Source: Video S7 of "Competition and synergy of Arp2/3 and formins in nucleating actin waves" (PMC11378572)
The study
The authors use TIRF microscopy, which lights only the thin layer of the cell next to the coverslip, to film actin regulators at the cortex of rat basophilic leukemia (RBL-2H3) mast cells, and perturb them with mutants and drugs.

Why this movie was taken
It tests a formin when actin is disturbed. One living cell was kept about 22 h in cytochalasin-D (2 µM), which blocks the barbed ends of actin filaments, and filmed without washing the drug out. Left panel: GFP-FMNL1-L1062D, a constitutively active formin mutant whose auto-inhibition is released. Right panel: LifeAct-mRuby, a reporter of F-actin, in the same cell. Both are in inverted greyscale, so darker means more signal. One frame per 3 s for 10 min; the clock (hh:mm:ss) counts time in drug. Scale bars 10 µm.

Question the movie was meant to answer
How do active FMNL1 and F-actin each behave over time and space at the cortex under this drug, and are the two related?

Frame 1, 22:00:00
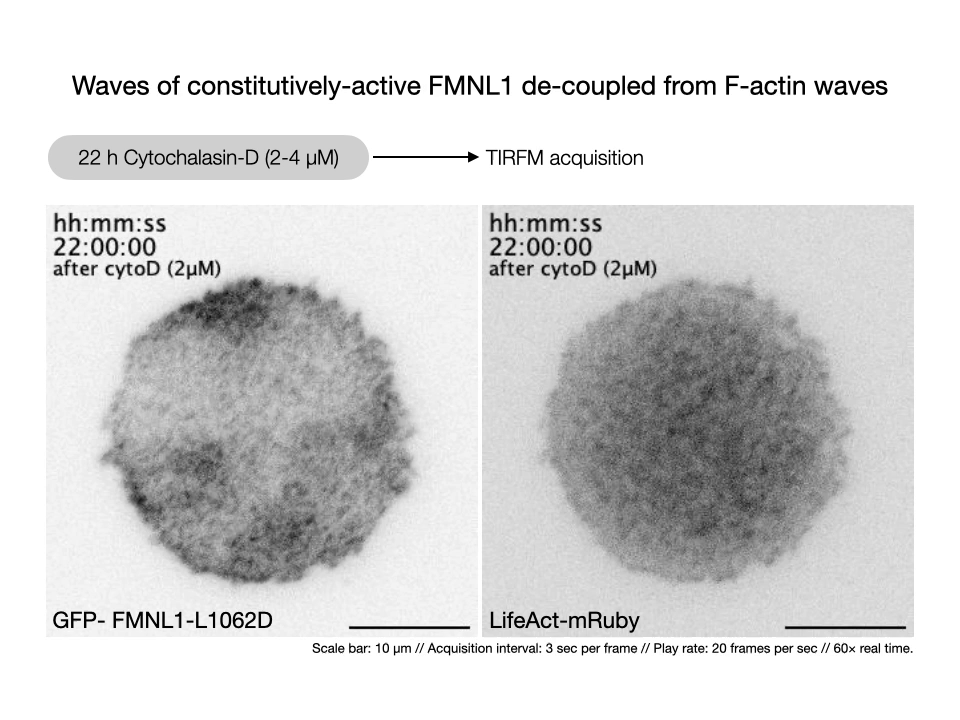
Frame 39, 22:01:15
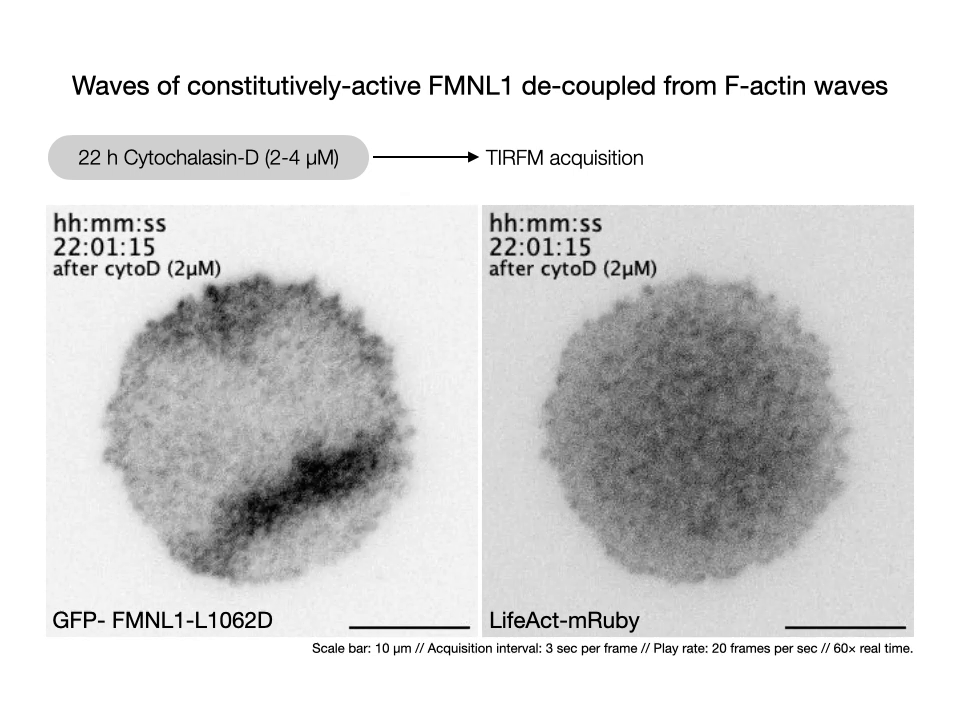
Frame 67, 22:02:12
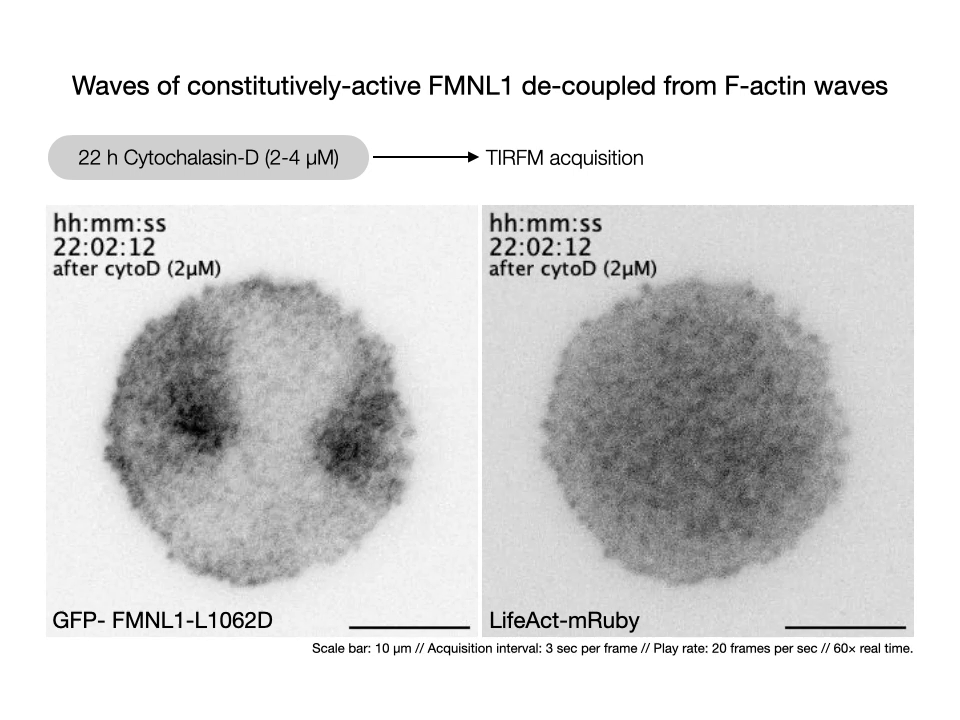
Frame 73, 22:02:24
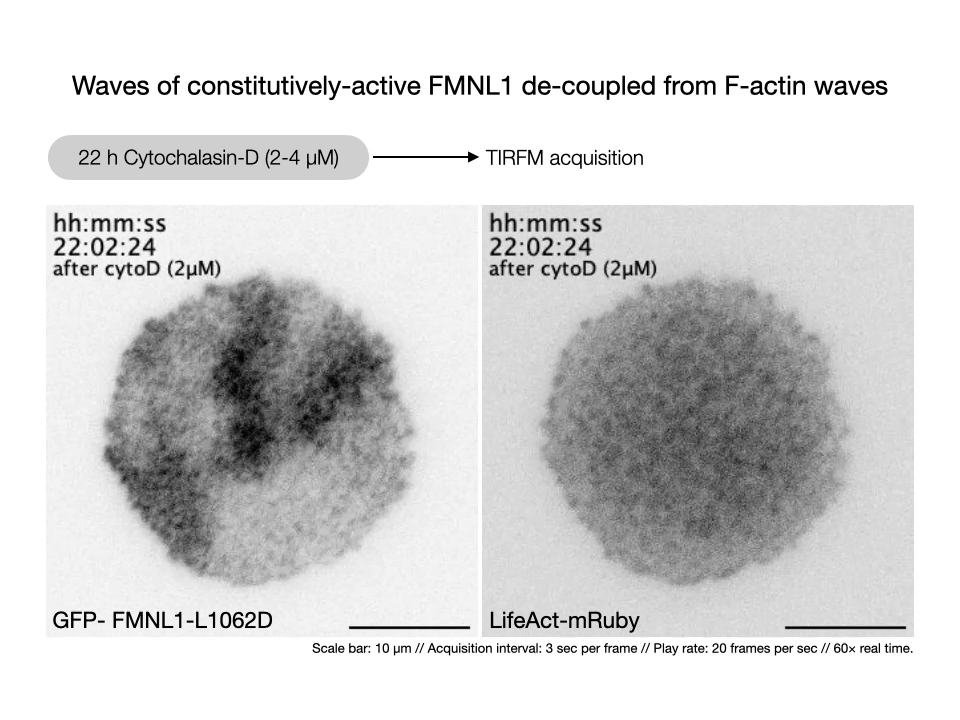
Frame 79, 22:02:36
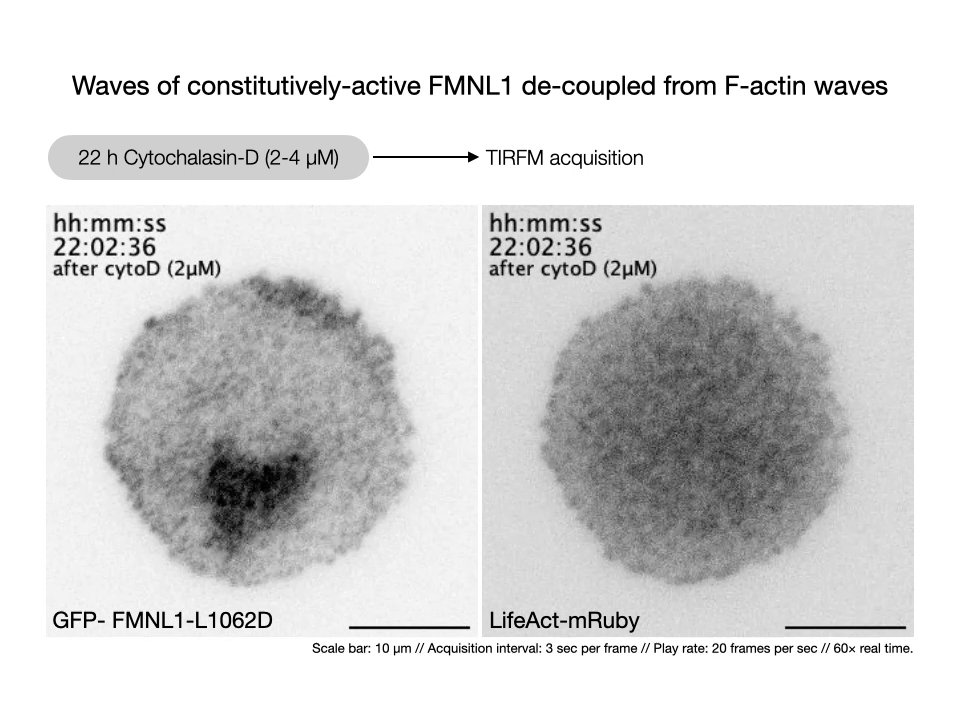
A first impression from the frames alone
A very small LifeAct rise trails each active FMNL1 front, so F-actin may be weakly coupled rather than fully uncoupled. Frames: LifeAct shows no visible band in any FMNL1 wave. My earlier regional averages nevertheless gave LifeAct about 2% below its local mean before a front and about 2% above it after, roughly 12 s behind FMNL1, in successive waves. The delay argues against simple bleed-through, which should peak inside the stripe. Established: cytochalasin-D caps barbed ends but does not remove all F-actin, and membrane height oscillates with a lag behind cortical protein waves in stimulated RBL cells (PMC5762918). Inference: either a residual actin response survives drug, or the membrane moves toward the coverslip behind the front. The second option would mean that formin or Cdc42 waves can deform the membrane without strong actin waves.

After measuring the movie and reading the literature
Faint actin-reporter signal follows waves despite actin-blocking drug
In both drug-treated mast cells that could be measured (2 of 2), the actin reporter rises by about 2–4% with passing formin or Cdc42 waves and then slowly falls back, although actin waves look abolished; whether this is new actin or a small change in membrane height is untested.

First, what is missing: no movie here has an inert red marker or latrunculin under this drug, so the cause of the signal is untested. The signal itself is seen in 2 of 2 drugged cells with LifeAct, one of which carries active FMNL1.

The movie was made to show that waves of active FMNL1 continue when actin waves are gone, and by eye LifeAct is flat. The first reader suspected a tiny trailing rise. It is real. Aligned to 1371 local front passages, from about six waves, LifeAct climbs from -1.8% at 15 s before the FMNL1 peak to +2.1% at 9 s after. Removing the whole-cell mean leaves a 2.2% swing, positive in 6 of 6 windows; shifted and shuffled controls stay within 0.2%, mirrored ones reach 0.7%. Stronger fronts give larger rises.

One correction: LifeAct does not wait 12 s. It rises fastest as FMNL1 peaks, then relaxes for a minute, so the lag and the apparent dip before the front both follow from a sawtooth. A leaky accumulator fits twice the variance of a delayed copy.

In Video S5, a drugged cell with a Cdc42 sensor and no active FMNL1 shows a local 2.9% rise (95% 2.3–3.6), positive in 4 of 4 windows. The untreated cell there, measured identically, swings from -20% to +25% at 6 s.

Residual filament assembly fits the order and kinetics. A membrane or cytosol shift toward the glass would fit too. Against height: 72 GFP puncta changed -0.1% (-1.7 to 1.4) where LifeAct rose 3.8%, and earlier RBL work found height increasing behind the F-BAR front, which should dim LifeAct if it means away from the glass. For height: the 34 unclipped puncta are too noisy to exclude it, puncta are disturbed as the wave passes, LifeAct texture scales with the mean, and GFP has a similar slow tail. I put residual actin at about 50% and height at about 40%. Bleed-through is unlikely as the main cause, since LifeAct does not peak with GFP, though one bleed bound was uninformative.

The source reports no detectable LifeAct waves in 14/14 CA-FMNL1 cells and draws them flat. That holds at displayed contrast; it does not establish zero coupling. The nearest opened paper, PMC5762918, measured height, not residual actin under drug. The movies are 8-bit and compressed, so percentages are approximate.

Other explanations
1) Membrane or cytosol moves a few nanometres toward the glass behind the wave; about 40%. For: small, near-multiplicative effect, larger at cell centre, GFP tail, published height waves that lag cortical proteins (PMC5762918). Against: all-puncta probe (weak); apparently opposite sign in PMC5762918; the authors' PM-mScarlet shows no comparable oscillation in 12/12 cells, but without drug, with mDia3, and not at 2% sensitivity.
2) GFP bleed-through as main cause; under 3%. It should peak with GFP; LifeAct is -0.5% at the GFP peak in S5, and in the main movie the fitted in-phase coefficient is -0.016 to +0.002 depending on decay time. A minor contribution is not excluded: zero-lag r is +0.13 in the main movie.
3) Bleaching, focus drift, flicker; under 2%. The effect survives frame-mean removal and exceeds shift, mirror and shuffle nulls.
4) Redistribution of LifeAct or existing actin without new assembly; about 5%; not separable here.

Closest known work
PMC11378572 (source, opened by keyword): same cells, drug and probes; calls actin and waves uncoupled; does not resolve a 2–4% locked rise. PMC5762918 (nearest other paper, opened): RBL waves in which F-BAR is in phase with the rate of membrane height change and ahead of height, actin negatively correlated with height change; same kinetic form, but it measures height, has no cytochalasin-D in the passages read, and apparently the opposite sign for a TIRF signal. PMC6413885 and PMC13281794 (abstract openings only, not opened): separable signalling and cytoskeletal networks; mitotic Cdc42 waves in mast cells. What is left as new: a small LifeAct rise locked to Cdc42/FMNL1 fronts under chronic cytochalasin-D in 2 cells. Eight abstract-level searches of open papers found no report of it.

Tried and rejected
Bleed-through as main cause, bleaching, flicker and shared-period coincidence rejected. LifeAct fine texture could not separate filaments from height: similar fractional rise, extra lag 0–15 s not distinguishable from zero. Fine-scale GFP/LifeAct covariance gave a bleed bound of 0.13, larger than the 0.034 needed to explain the swing; it is inflated by texture common to both channels, so it neither supports nor excludes bleed. Footprint area showed slow drift and GFP threshold changes only. The time-shift null in a check overlapped the lag window (its raw 95% level equalled the observed r); redone in a check. The shift null for the S5 correlation leaves a narrow margin, so the swing and shuffle tests carry that case. A background-strip control in a check produced no number.

